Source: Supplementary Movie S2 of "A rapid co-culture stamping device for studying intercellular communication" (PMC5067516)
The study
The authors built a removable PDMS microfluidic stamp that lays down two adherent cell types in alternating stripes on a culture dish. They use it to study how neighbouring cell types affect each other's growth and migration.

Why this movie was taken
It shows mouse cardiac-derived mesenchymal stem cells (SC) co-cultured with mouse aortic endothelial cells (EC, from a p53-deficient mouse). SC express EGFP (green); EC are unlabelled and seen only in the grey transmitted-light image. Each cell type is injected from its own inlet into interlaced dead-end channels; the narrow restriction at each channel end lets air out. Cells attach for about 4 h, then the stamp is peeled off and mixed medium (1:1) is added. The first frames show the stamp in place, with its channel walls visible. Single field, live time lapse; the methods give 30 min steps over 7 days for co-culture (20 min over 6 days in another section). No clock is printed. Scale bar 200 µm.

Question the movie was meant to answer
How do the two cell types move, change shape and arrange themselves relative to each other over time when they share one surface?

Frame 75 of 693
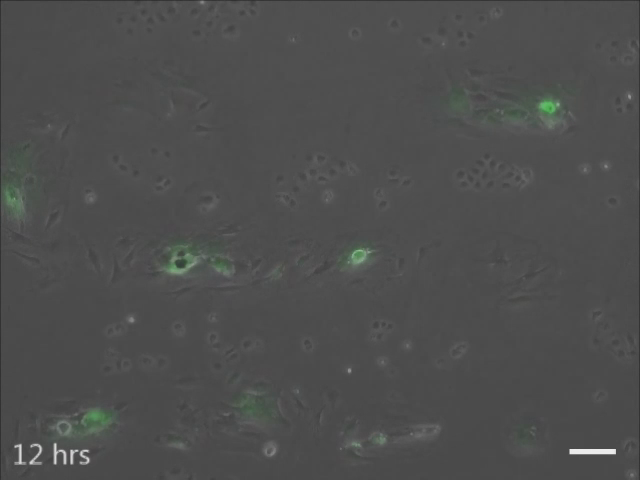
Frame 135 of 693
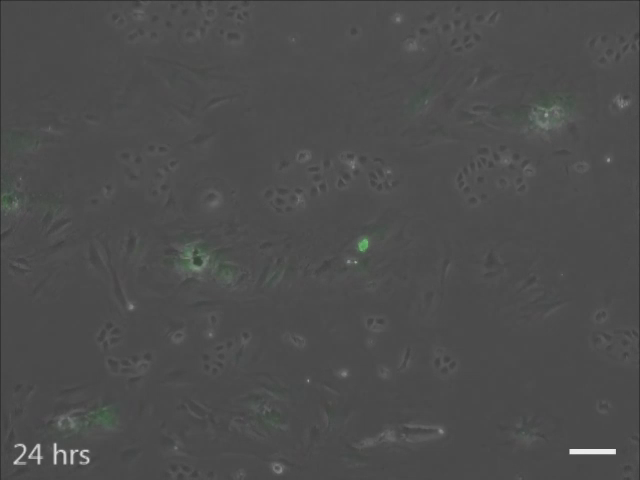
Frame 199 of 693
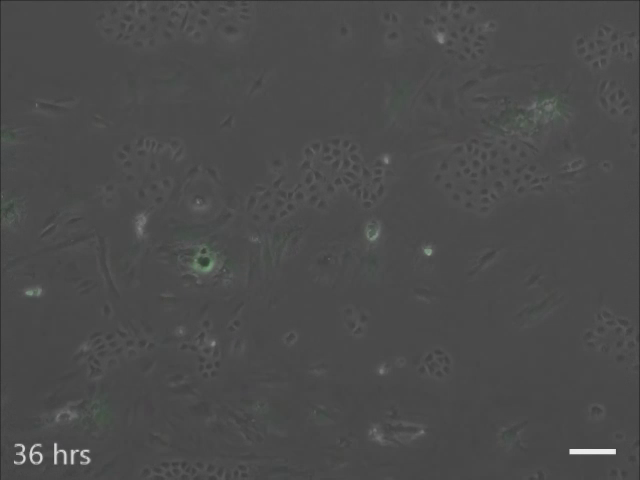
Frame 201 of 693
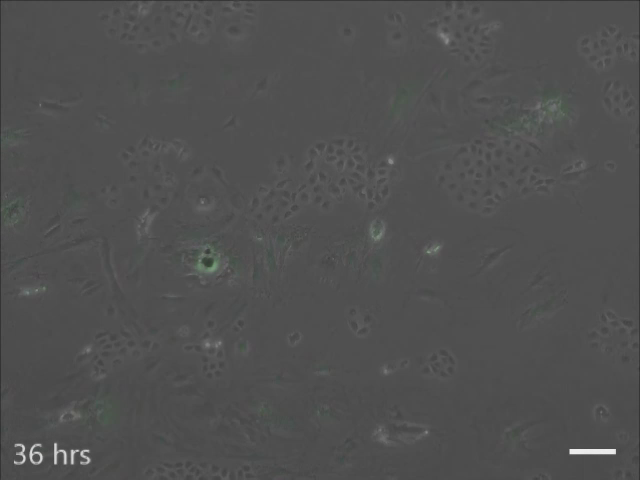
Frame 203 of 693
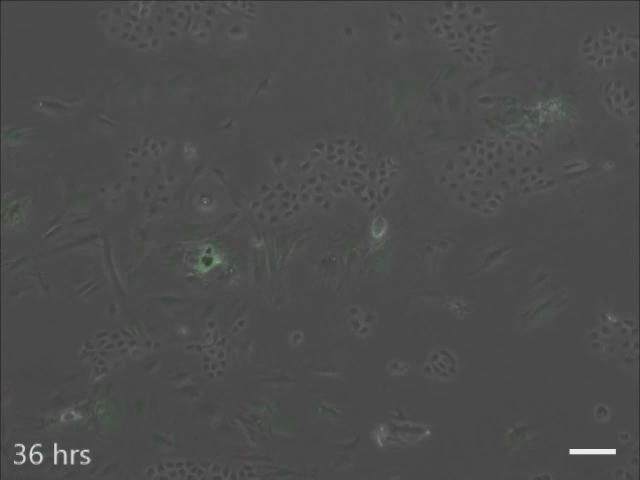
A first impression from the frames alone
A parked refractile body moves only after a long SC-like spindle reaches it, then travels back along the spindle. Seen: one small bright body holds essentially the same position from about frame 35 to 119 (about 17 h by the printed clock). A long unlabelled spindle then grows down to it, with contact clear at frames 135 to 139. Afterwards the body shifts along the spindle's axis toward the SC territory, slightly by frame 159 and much further by frames 178 to 198. The total is about 250 µm, estimated from the contact sheet. Another bright speck beside the neighbouring EC island stays fixed to frame 139, which argues against field drift up to then. Established: mesenchymal cells can pull matrix and attached particles rearward and can engulf dead cells. Inference: an SC captured and hauled, or engulfed, a dead or rounded cell. If so, SC clear and transport corpses across the bare gap between stripes. The notes do not describe this.

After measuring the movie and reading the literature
A thin cell appears to drag a stuck body
In one event, a small round body that sat still on the dish for about 18 hours began to move within about an hour of a thin cell seeming to touch it, travelled back along that cell, then left it and later vanished, whereas two other touched bodies nearby were not carried away.

Limits first. This is one event: of three touched bodies that I examined, one was hauled and two were not. An automatic test of when the spindle tip arrives did not confirm contact, because the process is too faint, so contact is judged by eye. Whether touch causes the motion, whether the body is dead, whether the spindle is an SC, and whether the body is on or in the cell are all untested and cannot be tested here.

What is seen. The clock gives 0.2 h per frame and the scale 4.35 µm per pixel. A compact bright body drifts in from just below the green SC clump soon after the stamp is peeled off and parks for about 17-18 h, frames 31-117. A thin unlabelled spindle from the SC stripe extends toward it; its tip seems to arrive at frames 117-123, and the body shifts at frame 121 and jumps by 125. The first reader put contact some three hours too late.

From frame 119 to 171 the body travels 185 µm, net 8° from the spindle axis, in bursts and pauses with a short backward slip, while the spindle's front pushes past it the other way. Field drift is at most 0.3 px, and a neighbouring speck stays put. Carriage by the spindle is my best reading, about 60%.

Then the story changes. From frame 171 to 183 the body moves 102 µm at 58° to the axis and ends 85-105 µm to one side, near another cell. 'Travels back along the spindle' is therefore wrong for the last third. It is gone at frame 199, when the image jumps sideways. Its steady brightness and exit from the cell make engulfment unlikely; the washout test is equivocal.

S1 and S3 give no clear repeat, 0 of 2, at a scale where contact cannot be resolved. One S3 speck drifts about 160 µm with no visible contact, which weakens the link between contact and motion. 'SC clear and transport corpses between stripes' is not supported as a general statement.

The paper does not report the event in the text I read and searched, Figures 4-6 or the supplement; Figures 1-3, captioned as device and L929 work, were not opened. The nearest known result is astrocytes dragging corpses by their processes (PMC3312890). What is left as new is a single probable example in another cell type. A repeat should label dead cells and SC membrane and count touched and untouched parked bodies.

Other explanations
1. Detachment or drift that coincided with contact: about 0.2. For: n=1, two contacted bodies did not move, an S3 speck drifts without resolved contact, and the last 102 µm is off the spindle. Against: 17-18 h still, onset close to apparent contact, 185 µm within 8° of the axis.
2. Engulfed and carried inside the cell: about 0.08. For: mesenchymal cells can take up dead cells (abstract). Against: leaves the cell at frame 171, contrast unchanged at 40-53, gone in one step at frame 199. The washout evidence itself is equivocal.
3. A live rounded cell moving by itself: about 0.1. For: arrives as a round cell with a possible green fringe; the off-axis path could be its own. Against: never spreads over ~34 h and was still until touched.
4. Stage drift, or a different object later: about 0.02. Drift ≤0.3 px and a continuous track.

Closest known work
PMC3312890 (opened), nearest: in a time-lapse injury culture, astrocyte processes adhere to dead cells and drag the corpses toward the cell body; a neuron also pulls a dead cell by its process. Same: process contact, adhesion, hauling by a non-professional phagocyte. Different: cell type, labelled/identified dead cells, engulfment follows. Left as new: at most one likely example in a cardiac mesenchymal-endothelial co-culture, over a longer path (185 µm), ending off the cell.
PMC5299216 (opened): beads on Swiss 3T3 lamellipodia move rearward with actin flow at 46.6 nm/s. Same: surface cargo carried backward. Different: 1 µm coated beads, faster, seconds to minutes.
PMC10349065 (abstract only): bone-marrow mesenchymal stromal cells take up dead neutrophils; no transport.
PMC3791455 (abstract only): macrophages lift surface-bound bacteria with filopodium and lamellipodium; professional phagocyte.

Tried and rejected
Automatic spindle-tip kymograph: did not confirm contact (tip 20-21 px short at frames 119-121) because the distal process is too faint. Colour of the body: no persistent green, origin undecided. Washout test: equivocal. Parked-then-moving specks in S1 and S3: hits were overlay text or poorly resolved movement, at approximate scales; a first attempt printed nothing. Full census of contacted bodies not done; three examined by eye. Engulfment cannot be tested without membrane or death labels.

